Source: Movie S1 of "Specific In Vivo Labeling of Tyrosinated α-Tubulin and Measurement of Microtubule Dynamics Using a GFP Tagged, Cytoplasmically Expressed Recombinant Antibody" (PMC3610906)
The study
The authors express in mammalian cells a single-chain antibody fragment (scFv) called 2G4, selected against tubulin and fused to GFP. They test where it goes in the cell, how tightly it binds, and whether it can be used to follow microtubules without altering them.

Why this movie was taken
It belongs to the live-cell imaging used to track microtubule ends over time, for comparison with cells expressing GFP-α-tubulin. It shows the periphery of one living LLCPK cell (pig kidney epithelial line) expressing 2G4-GFP, with no drug treatment mentioned. There is one greyscale panel; brightness is GFP fluorescence, from 2G4-GFP both bound and free in the cytoplasm. Imaging was by swept field confocal microscopy with a 100X objective at 37°C, 900 ms exposures. The printed clock is in minutes:seconds and runs from 0 to 05:00; about 61 distinct frames suggests roughly 5 s between images. Scale bar 5 µm.

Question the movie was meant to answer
Can individual microtubules and their ends be followed with 2G4-GFP in a living cell, and what, if anything, do they do over time?

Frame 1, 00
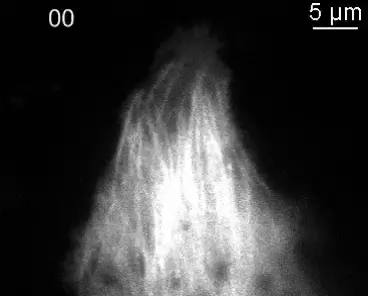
This tapering protrusion at the edge of an LLCPK cell is filled with microtubules, hollow polymers of αβ-tubulin that brace the cell and carry organelle traffic. In interphase cells their plus ends generally face the periphery, where GTP-tubulin adds at growing tips; loss of the GTP cap triggers catastrophe and rapid shortening, until rescue or complete loss. 2G4-GFP reports tubulin by binding it rather than being built into the polymer, so a bound antibody fragment could damp this turnover or bundle the polymers. The movie will test whether ends can be followed and whether they still grow and shorten.

At the start, 2G4-GFP decorates an array running along the protrusion's axis and converging toward its tip. The core is so densely packed, probably with overlapping or bundled microtubules in thicker cytoplasm, that single polymers cannot be separated. Toward the front and along the flanks the array thins into separate filaments, some of whose distal ends can be made out. The last 3–4 µm holds only faint, diffuse signal, consistent with unbound 2G4-GFP in a thin, probably actin-rich lamella that few microtubules enter. Round dark areas nearer the cell body are probably vesicles or other organelles excluding the probe. One frame cannot tell whether any end is growing, shortening or paused.

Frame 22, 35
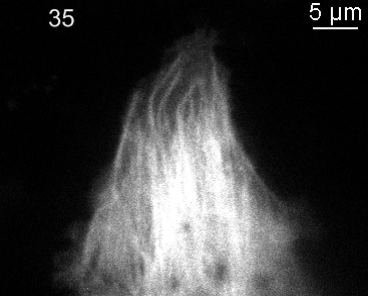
Microtubule ends are already behaving differently from one another, which argues that 2G4-GFP has not frozen the whole array. Of two curved polymers along one flank, the outer one gains about 2 µm toward the tip between 10 and 20 s, then stops advancing and by 35 s ends slightly farther back. That is roughly 14 µm/min, close to plus-end growth measured in LLCPK1 cells with GFP-α-tubulin (mean about 8.5–11.5 µm/min, with wide spread; PMC5962052). Tubulin addition is therefore probable, although sliding, straightening or movement into focus could contribute. On the opposite flank a separate filament, faint at 10 s, is distinct in the front by 25 s.

A central filament reaches far forward at 10 s and meets the outer curved one near the tip at 20 s, but is gone from there by 25 s, consistent with catastrophe. Another curved central filament brightens at 25–30 s, then blurs at its front by 35 s, which could be shortening or loss of focus. The outermost end on the first flank barely moves and may be paused.

Several polymers also bow and shift sideways, suggesting compression, motor forces or cortical flow. Meanwhile the lamella narrows and its tip withdraws only slightly, about 0.3 µm.

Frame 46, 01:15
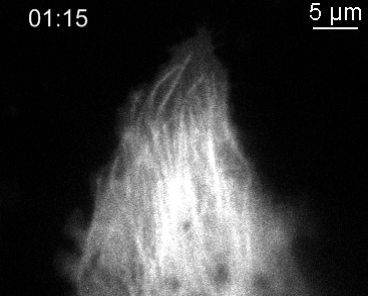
The microtubule array continues to turn over, and by 01:15 losses outnumber gains among the central and opposite-flank filaments. The filament along the flank opposite the curved pair pushes to within about 1 µm of the tip margin by 40 s, draws back roughly 2 µm by 50 s, and is no longer distinct at 01:15. A central filament reaches deep into the lamella at 01:05 but is gone from there 5–10 s later. Such reversals fit growth followed by catastrophe, supporting dynamic ends despite 2G4-GFP binding.

The curved pair persists, but its ends swing back and forth by about 2 µm. The inner end advances by 45 s, retreats by 50 s, advances again by 01:00, drops back at 01:05 and is far forward at 01:15. Repeated catastrophe and rescue would look like this, yet several 2 µm steps take only 5 s, so overlap or changing focus probably exaggerates them. By 01:15 the pair leans together near the tip.

The outermost filament, earlier judged paused, is continuous through 01:10 while bowing outward. By 01:15 its middle has vanished while the distal tip and the shaft nearer the cell body remain. Loss from the middle does not fit simple end shortening; breakage or movement out of focus fits better. Microtubules therefore change individually rather than the whole array collapsing, while the lamella margin stays almost still.

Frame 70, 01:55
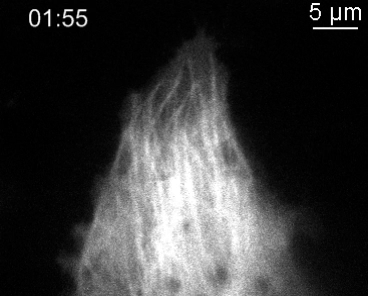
Microtubules near the tip are now being both replaced and lost, so the net loss seen up to 01:15 was not a lasting collapse. On the flank opposite the curved pair, distinct filaments reappear by 01:35–01:40. One of them extends roughly 1.8 µm between 01:45 and 01:55, ending inside the lamella about 2 µm from the tip margin. That is about 11 µm/min, matching mean plus-end growth in LLCPK1 cells with GFP-α-tubulin (about 8.5–11.5 µm/min; PMC5962052), so tubulin addition is probable even with 2G4-GFP bound, although sliding could contribute.

The curved pair stays long only until 01:30. The outer filament ends more than 3 µm farther back by 01:35, lengthens by about 2.5 µm over the next 15 s, and is short again at 01:55. The regrowth speed is ordinary and would fit rescue; both losses are too fast for typical shortening, so defocus or neighbour overlap probably adds to them. The inner filament draws back by 01:45, regrows by 01:50 and is sinuous at 01:55, suggesting a flexible polymer under compression.

The outermost flank filament, gapped at 01:15, is traceable again along much of its path by 01:45. So quick a return favours refocusing or rapid regrowth over permanent breakage.

Dark oval zones sharpen along both flanks, probably organelles excluding the probe or gaps between filaments, with peripheral filaments running around them.

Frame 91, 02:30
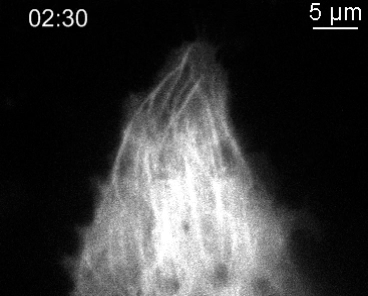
The microtubules keep turning over filament by filament, while those that persist bend and straighten. The flank filament that had just grown into the lamella draws back about 1–1.5 µm by 02:00, and its outer segment is faint by 02:10. This fits catastrophe soon after growth, although loss of focus is possible.

On the opposite flank, a curved filament gains about 1.7 µm by 02:05, reaches nearly to the tip at 02:10 and has dropped back by 02:15. The outermost of the curved filaments ends about 1 µm farther back at 02:20 than at 02:15. By 02:30 a continuous line runs along this flank to within about 0.5 µm of the margin. Regrowth is plausible, but overlap with an inner neighbour could produce the same line.

A central filament is wavy at 02:15 and then straight and brighter by 02:20, with its end almost stationary through 02:30. It is probably a paused polymer relieved of compression or pulled taut, perhaps alongside another.

The tip withdraws about 0.8 µm, leaving fine projections that are probably retraction fibres or filopodia. The gap between the foremost microtubule end and the margin closes from about 2 to 0.5 µm, roughly half through this retraction and half through ends reaching farther forward.

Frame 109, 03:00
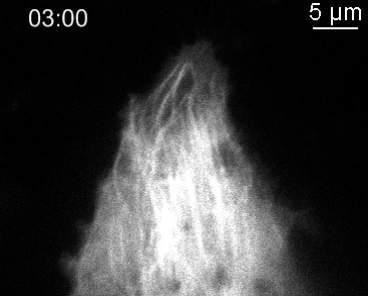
Microtubules first converge on the tip and then withdraw, while the cell margin stays almost still, so this time the gap between them widens, from about 0.5 to 2.5 µm, because polymer ends retreat. A filament from the flank opposite the curved pair comes into line with the tip by 02:40 and meets the outer filament there at 02:45–02:50. Plus-end growth is likely, though sideways swinging could contribute. It ends about 1.5 µm farther back at 02:55, and by 03:00 its clear portion stops more than 3 µm behind that, with only a faint arc ahead of it. Catastrophe is plausible, but 3 µm in 5 s would be unusually fast, so defocus or bending under a neighbour may exaggerate it.

The outer filament is continuous through 02:45, fades at 02:50 and shows a gap by 02:55. Filament segments persist beyond the gap, while a short one now points into a small flank projection. Breakage fits better than simple end shortening; compressive buckling breaks microtubules in other cells' lamellae. However, defocus of the middle could look alike, as at 01:15, and the short filament could also be new growth.

The central polymer judged paused holds its end until 02:35. At 02:40 a shorter segment ends about where the flank filament crosses it, so the pause may have lasted longer, hidden by the crossing.

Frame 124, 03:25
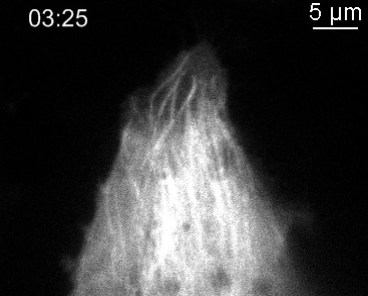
Neighbouring microtubules keep switching independently. A central filament gains roughly 1.5 µm by 03:05 and slightly more by 03:10, then ends about 1 µm farther back at 03:15 and another 3 µm back at 03:20. This sequence fits rapid plus-end growth followed by catastrophe, although 3 µm in 5 s is fast for shortening and some of the loss may be defocus. Meanwhile, a diagonal filament crosses it at 03:15, stands out straight at 03:20 and hooks toward the tip by 03:25. Because its end occupies nearly the same place as the lost central end, crossing or sideways swinging could be mistaken for new growth.

One curved filament advances about 2 µm by 03:10, coming within about 0.6 µm of the margin, draws back about 1 µm at 03:15 and lies near the margin again by 03:20–03:25. An outer neighbour's path is traceable through a sharp bend by 03:20–03:25, so bending or defocus may explain the earlier gap, making breakage less certain than I suggested.

The short filament in the flank projection persists through 03:15 but is indistinct by 03:20, probably through depolymerization. A dim projection remains, so the cell edge does not immediately collapse without it.

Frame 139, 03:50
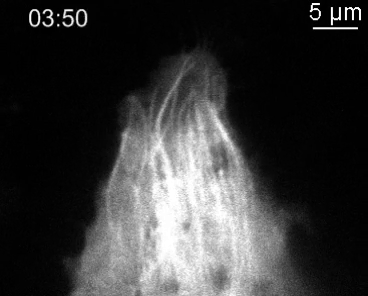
Microtubule ends still grow and shorten independently, while surviving filaments realign into fewer, stronger tracks. The hooked diagonal filament reaches about 1.5 µm farther by 03:30 and holds near there at 03:35. It fades back by 03:40, and its forward portion is no longer distinct by 03:50. This supports growth, pause and catastrophe rather than mere crossing, although the fast advance probably includes some straightening or sliding.

The curved filaments do the opposite: their foremost end drops back about 2 µm by 03:30, stays there at 03:35 and is near the margin again by 03:45. Catastrophe followed by rescue would explain this, but a neighbour could have replaced the lost end. The outer curved filament fades while one continuous filament brightens by 03:45–03:50, and a line along the opposite flank brightens too. More 2G4-GFP per line could mean that microtubules have come together, perhaps swept by cortical flow or motors, though better focus is possible.

A filament re-enters the small flank projection by 03:30–03:35 and stays through 03:45. By 03:50 its stretch within the projection dims while a bright spot remains at the projection's end, so retreat and defocus are both possible. Fine lines also divide the dark zone on the opposite flank at 03:30–03:40, so microtubules probably pass over or under it. The tip blunts and withdraws about 0.4 µm.

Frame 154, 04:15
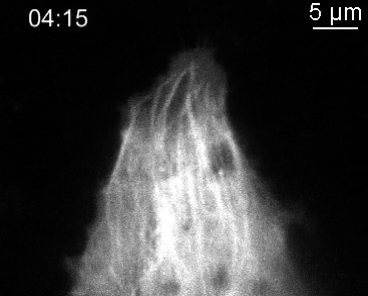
The strong tracks prove temporary: microtubules that ran together are separating into a fan. The bright curved line bends over by 04:00 about 1.5 µm behind the tip margin and keeps this hook at 04:05. A growing end deflected by the actin-rich lamella or by its rearward flow would bend this way; it does not visibly touch the edge. By 04:05–04:10 several filaments lie side by side where it ran, and by 04:10 its hooked end is gone. Close overlap therefore explains the earlier brightening better than stable bundling by 2G4-GFP.

A central filament extends from the array at 04:00, comes within about 2 µm of the tip margin by 04:05 and holds near there through 04:15, probably growth and then a pause, as the opposite flank track dims and its forward part is lost.

The filament at the small projection is traceable to the projection's end again by 03:55. By 04:00 it appears to curl over there, its end pointing back into the cell like a hairpin, and by 04:05–04:10 it lies instead along the edge toward the tip. A growing end caught at the membrane and then released or swept forward would do this, though two filaments could give the same picture. The projection nevertheless flattens and the lamella narrows beside it, so a microtubule entering it does not prevent retraction.

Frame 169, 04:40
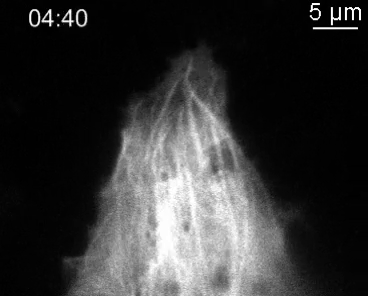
Microtubules are refilling the flank opposite the curved filaments while others retreat, so the fan is reorganizing into a new convergence behind the tip. On that flank a filament becomes clearer by 04:30, hooks inward to meet the central one by 04:35, and is straight and brighter by 04:40. Its end covers nearly 3 µm between 04:25 and 04:40, about 11 µm/min, which matches mean plus-end growth in LLCPK1 cells (about 8.5–11.5 µm/min; PMC5962052). Growth is therefore the simplest reading, though straightening or return to focus could contribute. One filament continues from the meeting point to about 1.5 µm from the tip margin, but overlap hides which polymer it belongs to. The central filament itself reaches forward to the curved one at 04:25 and is back by 04:30, a brief excursion or another crossing.

The filament curving from the small projection remains long through 04:25, loses its forward part by 04:30, and is clear only near the projection by 04:40. Catastrophe with rapid shortening is likely.

A filament again crosses the dark zone on the refilling flank from about 04:25, splitting it in two. Microtubules probably pass over or under an organelle there, or the zone is two spaces between filaments.

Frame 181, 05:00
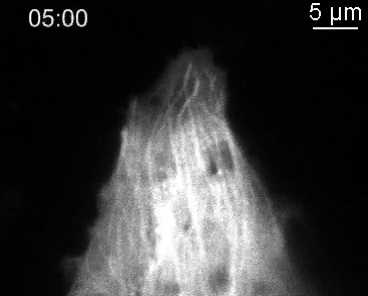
The convergence behind the tip is another temporary crossing, and the microtubules again part company within seconds. At 04:45 the bright filament from the flank opposite the curved ones seems to run on unbroken toward the tip, but by 04:50 it visibly crosses a central neighbour, which explains the ambiguous meeting point at 04:40. Its forward part dims by 04:55 and is indistinct at 05:00, while its base still follows the flank, consistent with catastrophe and shortening, though defocus is possible. The central neighbour advances by less than about 1 µm past the crossing and becomes sinuous, suggesting growth or sliding under compression. A second filament beside it ends roughly 2 µm from the tip margin, which itself withdraws only about 0.3 µm.

Farther back, a central line strengthens forward by roughly 2 µm between 04:45 and 04:55, probably growth, although overlap could contribute.

Over five minutes, 2G4-GFP lets individual polymers and many ends be followed outside the dense core. They still appear dynamic, but this movie alone cannot show that their rates are unaltered; that needs measured comparison with GFP-α-tubulin cells.

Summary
Microtubules in this LLCPK protrusion form a dense core that frays near the front into separate polymers. Their plus ends probably explore the thin lamella by growing and then rapidly shortening. Neighbours behaved independently throughout. A curved filament advanced about 2 µm between 00:10 and 00:20, and the curved pair then swung back and forth by about 2 µm. A flank filament grew about 1.8 µm between 01:45 and 01:55, then retreated 1–1.5 µm by 02:00. A central one gained about 1.5 µm by 03:05 and lost about 4 µm between 03:10 and 03:20. Filaments that persisted bowed, crossed and straightened, so the strong tracks at 03:50 and the convergence at 04:40 dissolved within tens of seconds. The dense core stayed in place while the front turned over. The tip margin withdrew about 2.3 µm over five minutes, mostly after 01:55. Very fast apparent changes (01:30–01:35, 02:55–03:00, 03:15–03:20) probably include bending, overlap or defocus.

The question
Partly answered. 2G4-GFP does let individual microtubules and many ends be followed at the front and flanks, most clearly at 01:55, 03:00, 04:15 and 05:00. Their ends advance, pause and withdraw, as expected of growth and catastrophe, so binding has not frozen the array. The clearest advances (01:45–01:55 and 04:25–04:40) run at about 11 µm/min, close to the mean 8.5–11.5 µm/min reported for LLCPK1 cells with GFP-α-tubulin (PMC5962052). In the study's bleaching movies a 2G4-GFP strip nearly matches its surroundings again within about 10 s, while tau-GFP recovers more slowly; part of this is free probe, but it fits loose, rapidly exchanging binding. Rescue is not securely shown, because reappearing filaments could be different polymers. Ends cannot be followed in the dense core, where filaments cross, or when they leave focus, and free probe adds haze. A few ends in one cell cannot show that rates are unaltered; that needs many tracked ends in both kinds of cell.

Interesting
1. When the margin retreated about 0.8 µm between 01:55 and 02:30, the foremost microtubule ends did not retreat with it; they reached farther, and the gap closed from about 2 µm to under 1 µm. From about 03:30 the ends mostly stopped 1.5–2.5 µm short again. Retraction may first overtake the ends, with actin flow or a local catastrophe factor restoring the distance later. The sequence is clear; the cause is a guess. Image actin and an EB protein together, then inhibit myosin II.

2. Filaments repeatedly become wavy and then straighten (01:55, 02:15–02:20, 05:00), suggesting compression from growth against the edge, motors or cortical flow. Bending is clear, its source uncertain. Photobleached marks on microtubules would separate sliding from growth, although 2G4-GFP may exchange too fast for this and GFP-α-tubulin would be needed; inhibiting myosin II or kinesin-1 would test the forces.

3. A dark flank zone, distinct by about 01:05, looks divided by filaments at 03:30–03:40, whole and larger at 04:00–04:15, and divided again from 04:25, while its counterpart on the other flank fades by about 03:15. Dark spots farther back move less than 1 µm. The spots may be anchored organelles; the changing zones could be organelles, or merely spaces between microtubules in thin cytoplasm. Endosome, lysosome and membrane dyes with z-stacks would test this.

